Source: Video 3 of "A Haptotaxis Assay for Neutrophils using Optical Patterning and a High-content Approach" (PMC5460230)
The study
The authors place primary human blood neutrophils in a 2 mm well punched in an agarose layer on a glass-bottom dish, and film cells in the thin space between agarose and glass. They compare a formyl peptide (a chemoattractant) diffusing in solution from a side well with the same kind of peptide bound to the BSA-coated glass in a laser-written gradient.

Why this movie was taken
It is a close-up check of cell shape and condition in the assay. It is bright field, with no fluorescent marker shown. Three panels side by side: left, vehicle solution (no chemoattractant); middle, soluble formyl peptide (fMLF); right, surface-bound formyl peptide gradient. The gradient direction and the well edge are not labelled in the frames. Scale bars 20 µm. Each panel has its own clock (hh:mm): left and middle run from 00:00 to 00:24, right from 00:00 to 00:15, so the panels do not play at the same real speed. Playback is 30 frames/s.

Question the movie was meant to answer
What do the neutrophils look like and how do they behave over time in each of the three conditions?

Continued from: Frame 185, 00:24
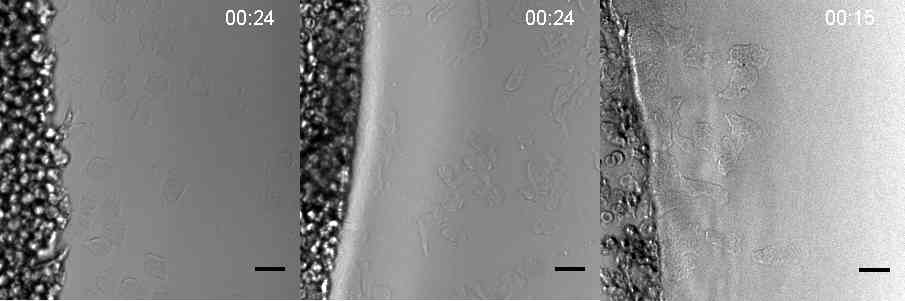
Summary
Human neutrophils crawl by pushing an actin-rich front forward and pulling the rear in with myosin II. Formyl peptide is known to drive this through FPR1; none of these molecules is labelled here. By each panel's own clock, vehicle and soluble-fMLF cells already lie flattened under the agarose at 00:00. Vehicle cells mostly reshape locally through 00:24, alternating between oval and angular forms. Soluble-fMLF cells become slender, angular or crescent-shaped, and some crawl 15-30 µm in roughly a minute. One speck-bearing cell travels about 130 µm away from the well in 11 minutes with a single detour, while others turn, pause or stay put.

On bound peptide, neutrophils start sparse and confined to the well. A flattened front first probes beneath the agarose at about 00:02 and withdraws, while another cell lies across the edge. The first lasting entry begins at about 00:04 and that cell is clear of the edge by 00:08. More follow, pausing, turning and restarting, and by 00:15 the furthest front is roughly 90 µm out. A short stretch of this panel is missing near 00:14.

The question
The movie answers the shape and behaviour question partly. Neutrophils in all three conditions keep reshaping, so most look viable. Vehicle cells are thin, oval to angular and weakly motile (00:08, 00:15, 00:24). Soluble-fMLF cells are more polarised and more mobile (00:08, 00:15, 00:24). Their outward moves outnumber inward ones, but headings are mixed and the mean drift differs little from vehicle. This fits chemotaxis blended with frequent turning, as in the companion soluble assay, where fMLF tracks spread far from the well. Bound-peptide cells are compact or branched in the well (00:00, 00:02), then flattened, lobed or wedge-shaped under the gel (from 00:04 to 00:15). Their outward movement is not a test of haptotaxis: the gradient is unlabelled here, it runs along the well edge in the companion haptotaxis movie, and cells also enter on uniform peptide in another companion. Cell density and starting stage differ between panels, and faint outlines limit tracking.

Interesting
First, entry on bound peptide proceeds by failed probes, then one lasting invader, then followers along the edge as the well crowds. Crowding, LTB4 relay or a loosened gap could recruit them. The order is fairly certain, the cause is not. Squeezing of the nucleus has been linked to LTB4 production in confined neutrophils (PMC12922757), so the leader itself might signal. Vary cell density on uniform peptide, with and without an LTB4-receptor (BLT1) blocker.

Second, some cells stay inert beside active neighbours: round cells in the bound-peptide well for minutes, and one flattened, grainy cell under soluble fMLF for about 16 minutes. They could be unprimed, low in FPR1, poorly attached or dying. I am confident of the difference, not its cause. Combine viability dye and FPR1 staining with tracking.

Third, the speck-bearing fMLF cell resumes its outward course after a detour, whereas the leading bound-peptide cell, once about 55 µm out, turns along the well before advancing again. A diffusing cue and a surface cue may set different headings. Confidence is low, resting on one cell each. Track many cells with the gradient axis marked, on graded and uniform bound peptide.

